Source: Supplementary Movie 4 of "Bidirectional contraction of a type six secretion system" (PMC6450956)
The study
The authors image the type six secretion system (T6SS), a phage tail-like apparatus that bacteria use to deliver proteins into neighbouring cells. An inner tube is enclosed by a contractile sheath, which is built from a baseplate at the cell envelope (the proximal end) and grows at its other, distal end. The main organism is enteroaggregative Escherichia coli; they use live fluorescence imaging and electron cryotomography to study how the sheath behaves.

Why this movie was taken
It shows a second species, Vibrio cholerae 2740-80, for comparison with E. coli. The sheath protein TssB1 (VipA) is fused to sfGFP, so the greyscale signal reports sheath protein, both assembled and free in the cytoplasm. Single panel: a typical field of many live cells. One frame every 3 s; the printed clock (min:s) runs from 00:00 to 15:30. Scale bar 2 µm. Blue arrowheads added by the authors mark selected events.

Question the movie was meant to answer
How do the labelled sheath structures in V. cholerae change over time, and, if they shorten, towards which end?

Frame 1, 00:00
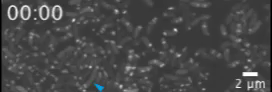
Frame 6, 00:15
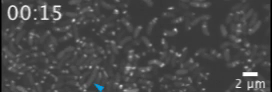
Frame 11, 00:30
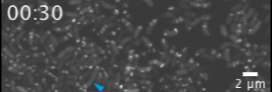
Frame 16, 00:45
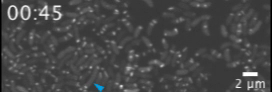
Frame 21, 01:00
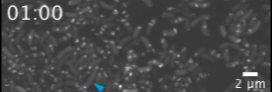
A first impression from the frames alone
A VipA rod that neither fires nor is recycled for the whole 15.5 minutes. This rod keeps nearly the same place, angle and length in every close-up panel from 00:00 to 15:30, while the adjacent cell builds and loses several structures. The earlier imaging cited in the notes reports extended V. cholerae sheaths lasting up to 220 s, and spent sheaths are usually taken apart in tens of seconds. It could be an extended sheath locked at both ends (for example by TagA), a contracted sheath that ClpV does not recognise, a sheath in a dead or energy-depleted cell, or an aggregate. The area around it shows little diffuse signal, so much of that cell's VipA may be tied up in it. Persistence is seen; the state of the rod is inference. Unseen replacement between the displayed frames cannot be excluded.

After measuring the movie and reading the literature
One secretion sheath probably stays cocked all movie
One short rod of sheath protein in a Vibrio cholerae field (1 of 11 spots that last all 15.5 minutes) neither fires nor disappears, and is most likely an extended secretion sheath in the slow tail of waiting times that a published contraction rate already predicts.

The type six sheath assembles across the cell, waits, contracts and is dismantled. The first reader saw one V. cholerae rod that seemed to do none of this for 15.5 minutes.

What cannot be tested comes first. Assembly of the rod precedes the movie, and no ClpV, viability or mutant V. cholerae data are available, so its state and the cause of its persistence are inferred.

The observation holds. The rod is present in all 311 frames. A frame-by-frame test that falls in 3 of 3 author-marked events stays high here. Of 171 spots tracked from the start, 11 last to the end, and only this 1 of 11 is rod-like at constant angle in all seven windows. It is not perfectly constant: it moves about 0.1 um, only partly with its surroundings, and its fitted length falls about 10% when the neighbouring cell's signal changes.

An extended sheath in its waiting phase is most likely, at about 60%. Length (0.65-0.75 um) is at or slightly above that of the marked sheaths before firing (0.54-0.63 um), and it does not wander like the contracted arrow-2 sheath. But length separates the states cleanly in only 1 of 3 events, and brightness does not separate them at all. An unrecycled contracted sheath, a compromised cell or an aggregate remains open.

Calling the persistence anomalous is not supported. Two of three marked sheaths wait about 300 and 335 s, beyond the cited 220 s. A published study found 85 of 159 wild-type sheaths contracting within 5 minutes. At that rate 2.9 of 27 rod-like tracks should last 870 s; 3 of 27 did, although only this one was confirmed rod-like to the end. The agreement is rough and the numbers small, but no special lock is needed. As a control, the non-contractile E. coli mutant keeps 53 of 61 tracks to 585 s, against 28 of 139 in wild-type E. coli and 24 of 164 here.

The source paper describes the static phase and measures it in E. coli (214 +/- 123 s, Fig. 5d). For V. cholerae, Suppl. Fig. 2 counts only sheaths that contract. The nearest paper already shows many wild-type sheaths unfired at 5 minutes, and related systems wait over 10 minutes. What remains new is one probable extended sheath seen unfired for 15.5 minutes. Films of 5 minutes, or counts of completed contractions alone, would miss such waits.

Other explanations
1. Contracted sheath not recycled by ClpV, about 16%. For: the length separation is weak (1 of 3 events clean); a long oblique sheath could contract to 0.65 um. Against: longer than the arrow-2 contracted sheath, no wandering. Needs a ClpV channel; cannot be run.
2. Sheath in a dead or energy-depleted cell, about 11%. For: dim surroundings, no other event assigned to that cell. Against: grey level beside the rod near field median. Needs a viability dye; cannot be run.
3. Aggregate or polysheath-like polymer of plasmid-expressed protein, about 10%. For: strain table lists delta-vipA pBAD-VipA-sfGFP. Against: sheath-like width, length and brightness; polysheaths are described only without ClpV. Needs an assembly-deficient strain; cannot be run.
4. Unseen replacement, about 2%. Against: every frame tested; the test falls in 3 of 3 marked events. An identical rebuild within a frame or two is not formally excluded.
5. Imaging or compression artefact, under 1%.
TagA locking is a possible mechanism of the static phase, not a separate rival; untested here.

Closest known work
Nearest: PMC5797969 (opened, passages). V. cholerae vipA- with pBAD24 msfGFP-tagged vipA: 85 of 159 wild-type sheaths contracted in 5 min, so 74 did not; VipA-N3 0 of 204; mutants stable >1 h; mean length 0.53-0.59 um. Same: species, plasmid expression, large unfired fraction. Left as new: one wild-type-sequence rod followed without firing to 15.5 min, if it is extended.
PMC6745524 (opened, passages): V. cholerae extended up to 220 s, mean 50 s, n=150; no extended wait in the tagA mutant; the contraction counts there used 5 min movies. Differs: 2 of 3 author-marked sheaths here exceed 220 s.
PMC7896307 (opened, passages): P. aeruginosa H2, comparable with E. coli, extended for longer than 10 min; says comprehensive V. cholerae measurements had not been made. Differs: species.
PMC5511345 (opened, passages): dynamic versus static VipA localisation scored under ampicillin. PMC7545191 (opened, passages): non-dynamic VipA-N3 sheaths. PMC4239648 (abstract only): ClpV recycling.

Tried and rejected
Brightness per length as a test of extended against contracted: ranges overlap. Length as a decisive test: clean in 1 of 3 events only, so kept as weak evidence. First arrow-event fits without background subtraction fitted the cell body. Temporal-minimum site counts mixed in neighbouring pixels and cell bodies. First Movie 1 census failed on a mask error, rerun. All-spot survival as evidence on extended sheaths: replaced by the 27 rod-like tracks. Depletion of the cell's free VipA into the rod: not supported. One local registration block (frames 240-265, smaller window, 1.24/-2.76 px) disagrees with the larger windows and was treated as a failed match because a changing bright structure lies in it (inference).

